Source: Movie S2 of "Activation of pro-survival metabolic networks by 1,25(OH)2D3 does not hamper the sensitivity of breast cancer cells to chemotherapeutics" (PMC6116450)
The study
The authors treat human breast cancer cell lines with 1,25(OH)2D3 (calcitriol, the active form of vitamin D3) and examine what it does to energy metabolism, redox balance and related signalling.

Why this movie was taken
It is part of the measurement of reactive oxygen species in MCF-7 cells (a luminal, oestrogen receptor-positive line). Cells in a 24-well plate were treated with 1,25(OH)2D3 for 72 h, incubated with MitoTracker Green for 15 min and then with 5 µM MitoSOX Red for 15 min, and moved to dye-free medium without phenol red. Red is MitoSOX Red, which reports mitochondrial superoxide; grey is the transmitted-light image of the cells. No green channel is evident in the frames seen. Dead cells can be strongly autofluorescent. Single panel, IncuCyte ZOOM, one image every 15 min, clock 0:00 to 5:00 (h:min). Scale bar 200 µm; field 0.85 x 0.63 mm. A separate movie shows the DMSO control.

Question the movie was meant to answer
What does the MitoSOX Red signal do over 5 h in 1,25(OH)2D3-treated cells, and in which cells is it seen?

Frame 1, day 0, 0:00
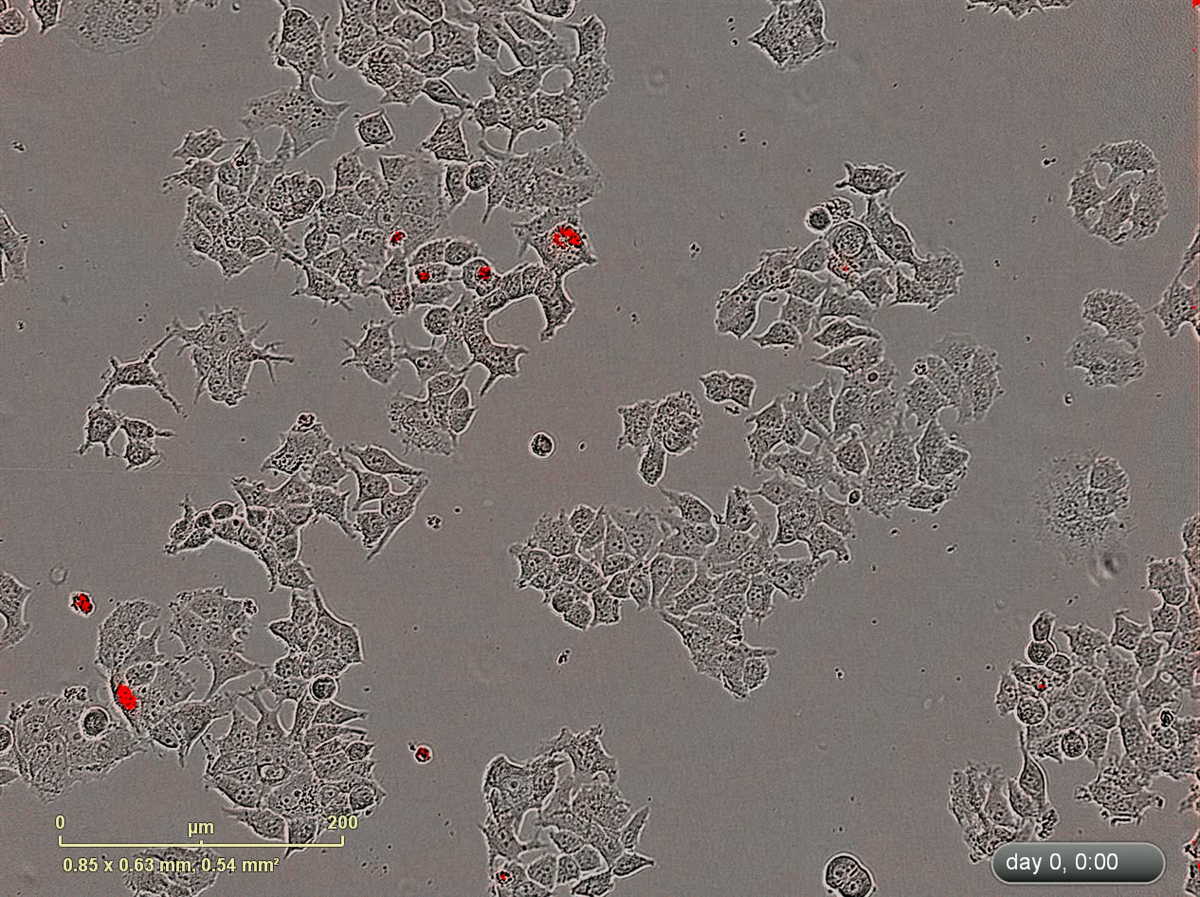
These MCF-7 cells are luminal epithelial cells that grow as cohesive islands held together by cell-cell junctions. Calcitriol acts mainly through the vitamin D receptor, a nuclear receptor that changes transcription, so after 72 h the cells should already be in an adapted state. Their respiratory chains normally leak some electrons to oxygen, making superoxide that SOD2 converts to peroxide in the matrix. MitoSOX enters mitochondria driven by their membrane potential and fluoresces once oxidised, most strongly when bound to nucleic acid. The movie asks whether this signal rises over 5 h, and in which cells.

At the start, most cells look viable: they are attached, flattened and in contact, some with spiky protrusions at island edges, and they show no evident MitoSOX signal at this display setting. That means low relative signal, not absence of superoxide. Strong signal is confined to a handful of cells. Some are small, shrunken and isolated, probably dying, where autofluorescence could contribute. Others sit within islands, including one with a compact oval signal the size of a nucleus, suggesting oxidised dye on DNA rather than in mitochondria. Several round cells are unlabelled, so rounding alone, which could also be mitosis, does not predict signal. Any calcitriol effect needs the DMSO movie.

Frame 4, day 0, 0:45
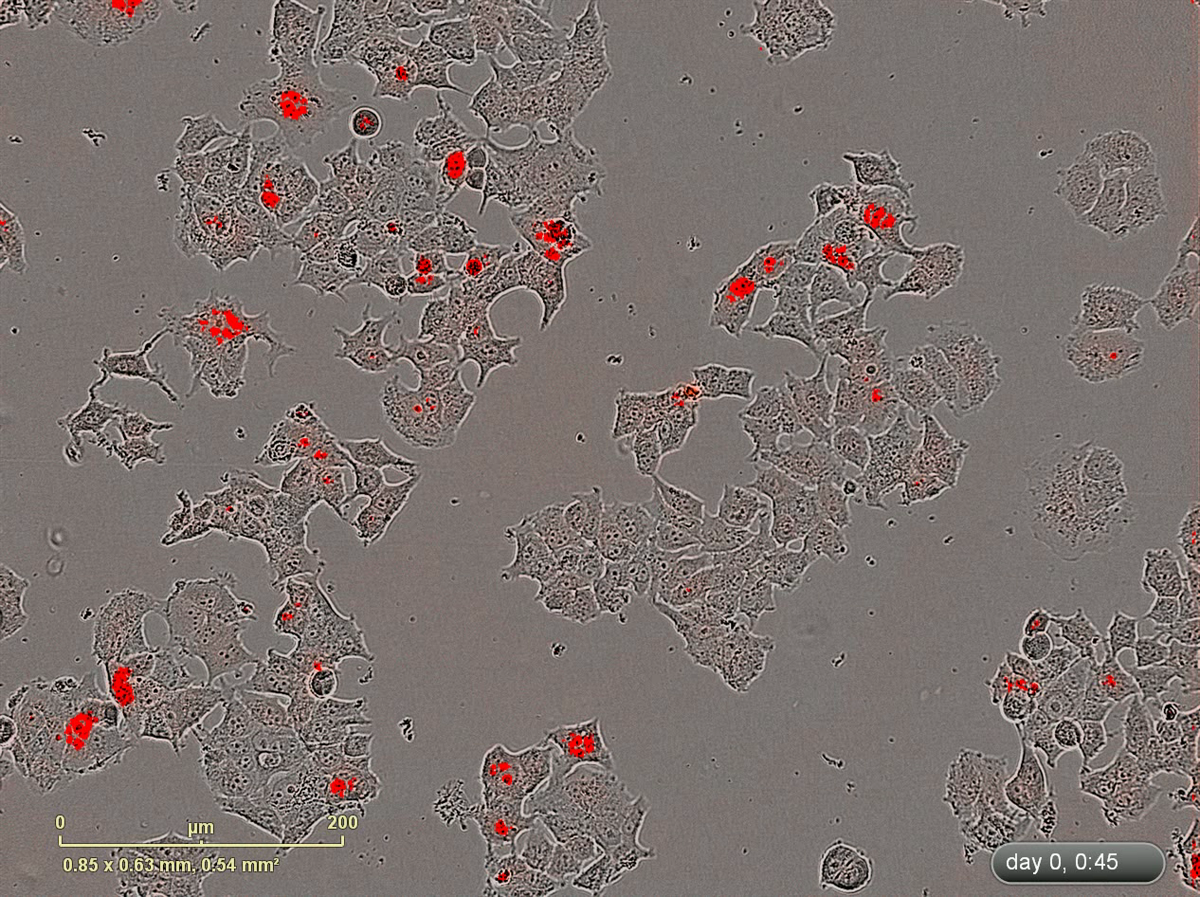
Mitochondrial superoxide is probably continuing to oxidise MitoSOX retained after the wash. The oxidised product is stable, but what is seen also depends on how much dye a cell took up, keeps and where it binds, so signal is not a direct readout of momentary superoxide. Attached cells with intact outlines now light up in many islands: a few brighten by 0:15, then many more by 0:45, when the labelled area is about eight times that at the start. The rise is therefore not just dead-cell autofluorescence, and several loose, shrunken bright bodies have actually left the field.

In one spread cell, a single compact spot at 0:15 becomes a central cluster by 0:45. Another flat cell first shows label on small, dense round bodies within what look like its nuclei, suggesting oxidised dye bound to nucleolar RNA. These dyes intercalate into DNA and double-stranded RNA and can relocate to the nucleus (PMC6278870), so not all signal need be mitochondrial.

Neighbours differ sharply, and the large central island stays mostly dim, perhaps reflecting differences in dye uptake, respiration or antioxidant capacity. Two unlabelled round cells, one in the lower-left and one in the upper-left island, each become two by 0:30, probably by division, so some cells still proliferate.

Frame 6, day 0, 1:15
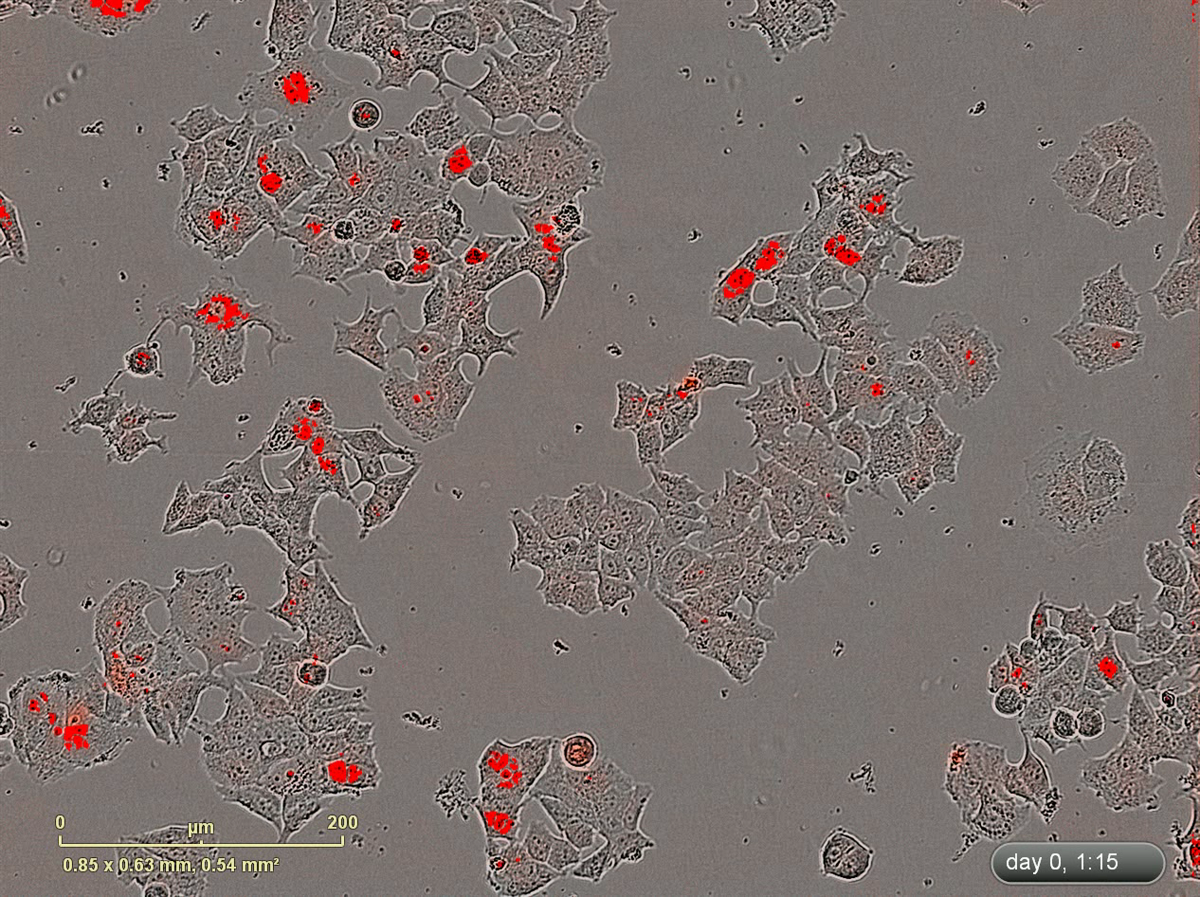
Oxidised MitoSOX is still building up in some attached cells, but others now lose concentrated signal, so the response is not a uniform climb. A string of adjoining cells in the left-central island and a pair at the edge of the upper-right island brighten. In the isolated spread cell, signal forms a ring around a clear centre by 1:00, as expected of perinuclear mitochondria, whereas the large central island stays mostly dim.

One strongly labelled spread cell in the bottom island rounds up and fills with intense signal by 1:00; by 1:15, still round, it has lost most of that but carries a weak, diffuse signal throughout. A flat cell in the lower-left island likewise goes from a compact oval label to diffuse and scattered signal. Dye spreading through the cell after depolarisation, dispersal of mitochondria or a shift in focus could each do this, so loss of bright label need not mean loss of oxidised dye.

A spiky cell rounds by 1:15 with modest signal, entering either mitosis or death. In the lower-right island, two unlabelled round cells now touch. The second is about as large as the first and sits where a flat neighbour was at 0:45, so that neighbour has probably rounded up; this is not yet evidence of a division.

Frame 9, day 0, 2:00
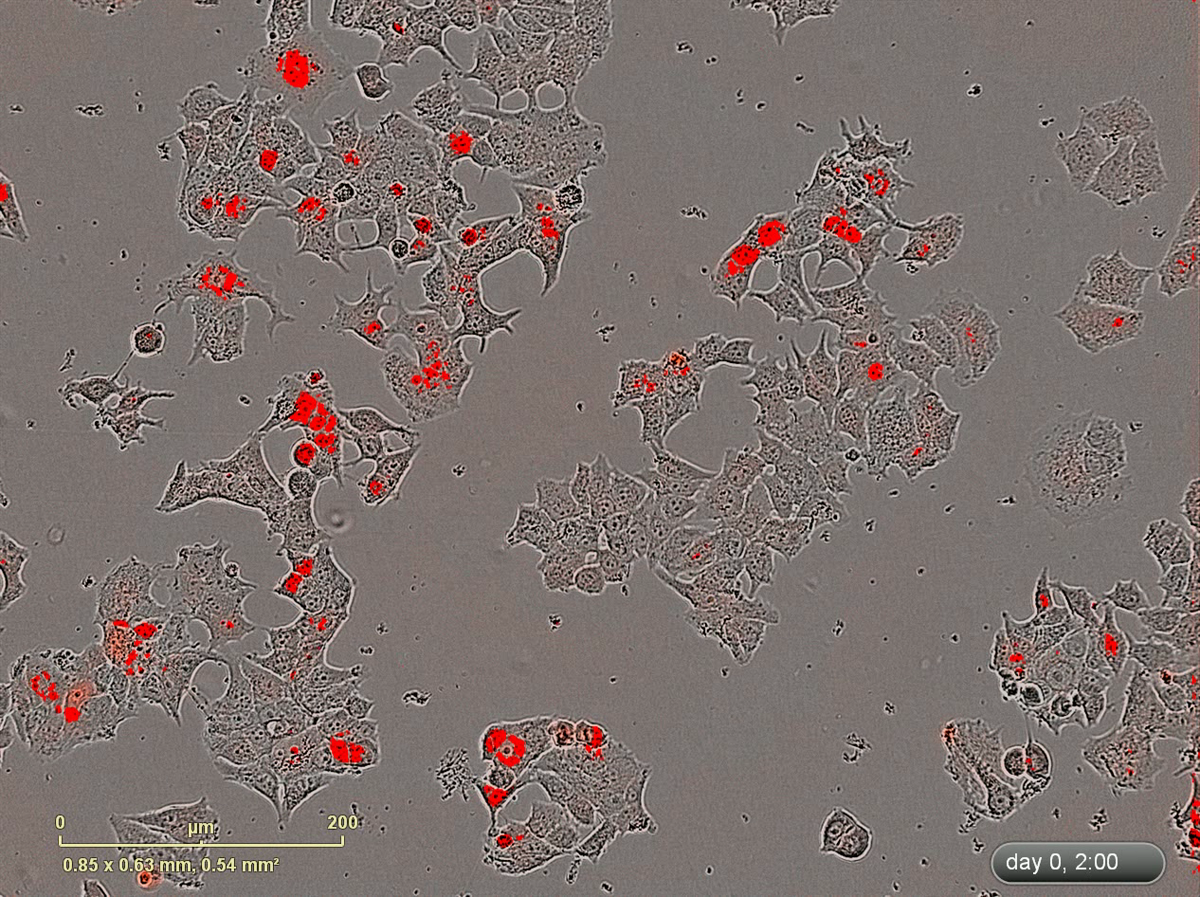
Superoxide-driven MitoSOX oxidation is probably extending to more attached cells, while others hold a plateau. In the spread cell below the upper-left island, a few spots at 1:15 become many clumps by 2:00, and its spiky neighbour also gains signal. The clumps lie over and beside the nuclei whose nucleolus-like bodies were labelled first, so displaced dye on nucleic acid is at least as likely here as perinuclear mitochondria. The large central island is still mostly dim, so whatever sets uptake or oxidation differs between neighbours.

The cell cycle also continues, in labelled and unlabelled cells. The bottom-island cell that rounded and became diffuse is two by 2:00, so its rounding was probably mitotic. The round cell above the upper-left island, weakly labelled at 1:15, also becomes two by 1:45. In the lower-right island the two touching round cells each split, one by 1:30 and the other by 1:45, and a third round cell there becomes two by 2:00. In the left-central island, a cell rounds with strong signal by 2:00 beside an unlabelled cell already rounding at 1:30; their fates are open. Detectable oxidation is therefore not, by itself, a sign of imminent death.

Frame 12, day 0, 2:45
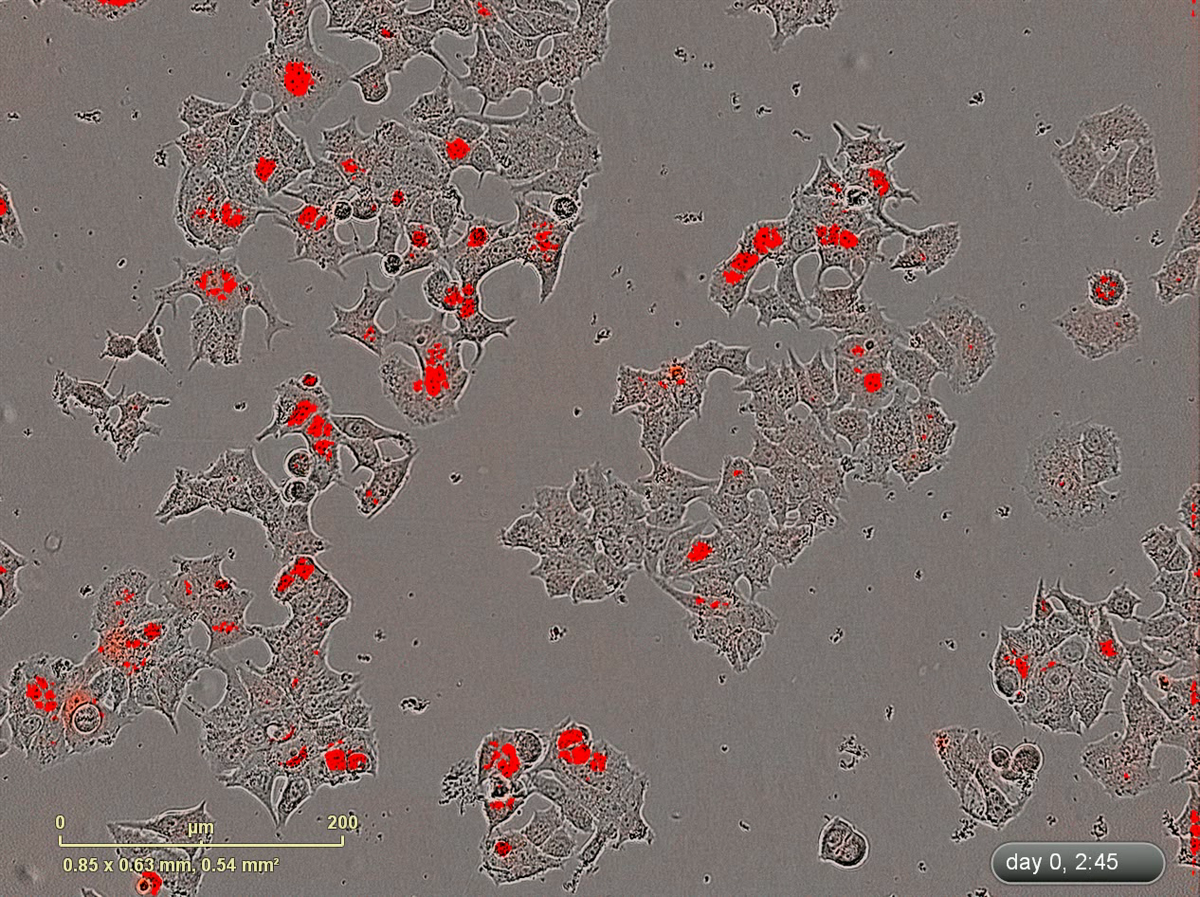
Labelled cells can lose bright MitoSOX signal while rounding and still divide. In the bottom island, the two round profiles overlap as one by 2:15, but by 2:45 two adjoining bodies lie side by side across a straight boundary, both strongly labelled as they flatten. These are probably the two daughters, and the label that had gone diffuse is concentrated again. The strongly labelled round cell in the left-central island dims over the same interval while staying round, and its unlabelled round neighbour develops a cleft by 2:45, probably cytokinesis. Mitochondria dispersed or lifted out of focus could fall below the display threshold; leakage is not excluded.

The spiky cell left of the islands, which rounded with signal at 1:15, dims and becomes two by 2:15. Its daughters show little label and re-spread by 2:45, so that rounding was a completed mitosis.

Oxidation is also becoming detectable in the previously dim central island. One flat cell shows spots at 2:15, fades at 2:30 and is strongly labelled by 2:45, while most neighbours remain dim. A cell at the far right rounds with scattered signal; its fate is open.

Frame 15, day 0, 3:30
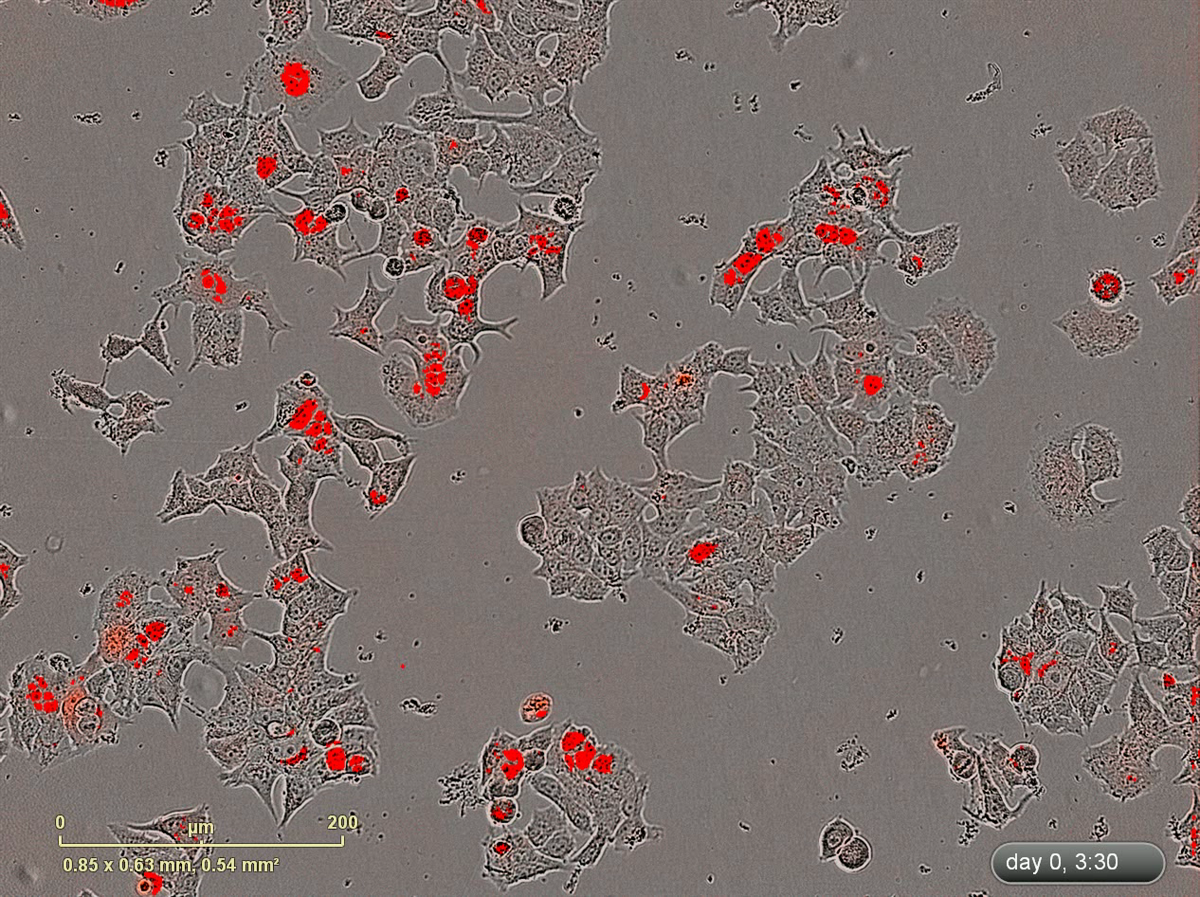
MitoSOX signal now rises and falls cell by cell while the total labelled area holds steady, so new oxidation is no longer the main visible change. Losses also occur in cells that are still flat. One in the upper-left island holds strong signal at 3:00, then loses most of it by 3:30. In the isolated spread cell, clumps widen around the nucleus until 3:15, then shrink to a few spots. Meanwhile, cells at the right edge of the central island and at the far right gain signal. Because neighbours do not change together, a focus drift of the whole field is an unlikely cause; dye movement, mitochondrial movement or depolarisation within single cells could explain the losses.

Division continues. The dimmed round cell in the left-central island pinches into two by 3:00, with label strongest in one half, and both it and its cleft neighbour have flattened by 3:30 with only weak spots left. The far-right round cell instead stays strongly labelled, so rounding does not always dim the signal. In the lower-left island a round cell becomes two by 3:30.

Near the bottom, one of a pair of adjoining attached cells rounds up by 3:15 while the other stays flat. A diffusely labelled round body appears beside the bottom island, perhaps a detached dying cell, where autofluorescence could contribute.

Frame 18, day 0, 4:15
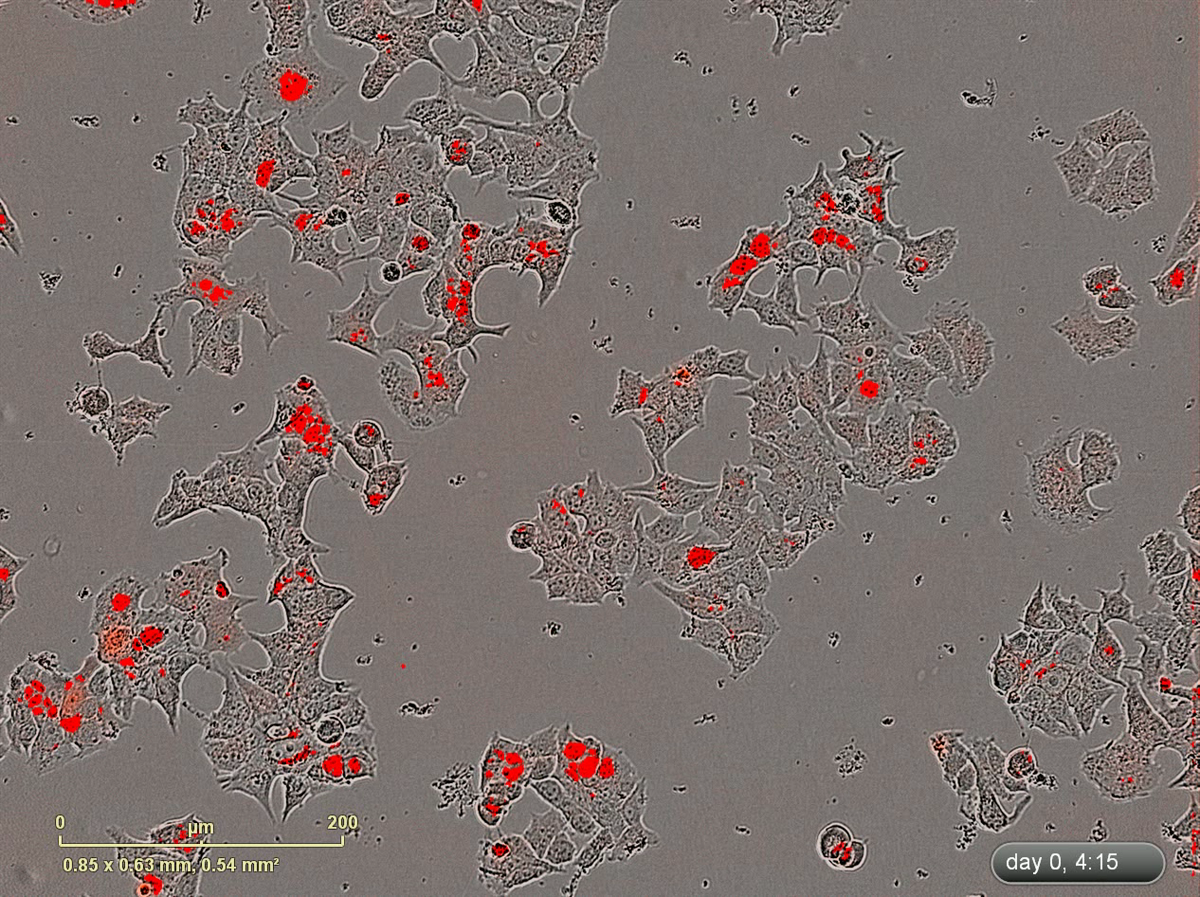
A cell carrying oxidised MitoSOX completes mitosis, but little bright label survives in its daughters. The strongly labelled round cell at the far right is still single at 3:45, pinches into two labelled lobes by 4:00, and by 4:15 forms two flattening daughters with only a few spots, about a third of the labelled area at 3:45. Mitochondria are normally partitioned between daughters, which may spread and dilute the signal. This strengthens the case that label does not mean imminent death.

Other cells are rounding, some labelled and some not. The upper-left cell that lost its signal while flat is round and strongly labelled at 3:45, then dims while round. In the pair near the bottom, clear signal appears at the contact between the cells at 4:00, as the round cell's outline becomes subdivided and the other cell starts to round. That may be a cytokinesis with overlapping daughters, but it is not resolved. A few spots appear in the left part of the central island. The diffusely labelled body has left the field, consistent with a loose, perhaps dead cell.

Another flat upper-left cell loses its compact label to a diffuse tint at 4:00, with a clump at its far end, and the compact label is back by 4:15. Such rapid recovery suits redistribution within the cell or a local focus change better than irreversible efflux.

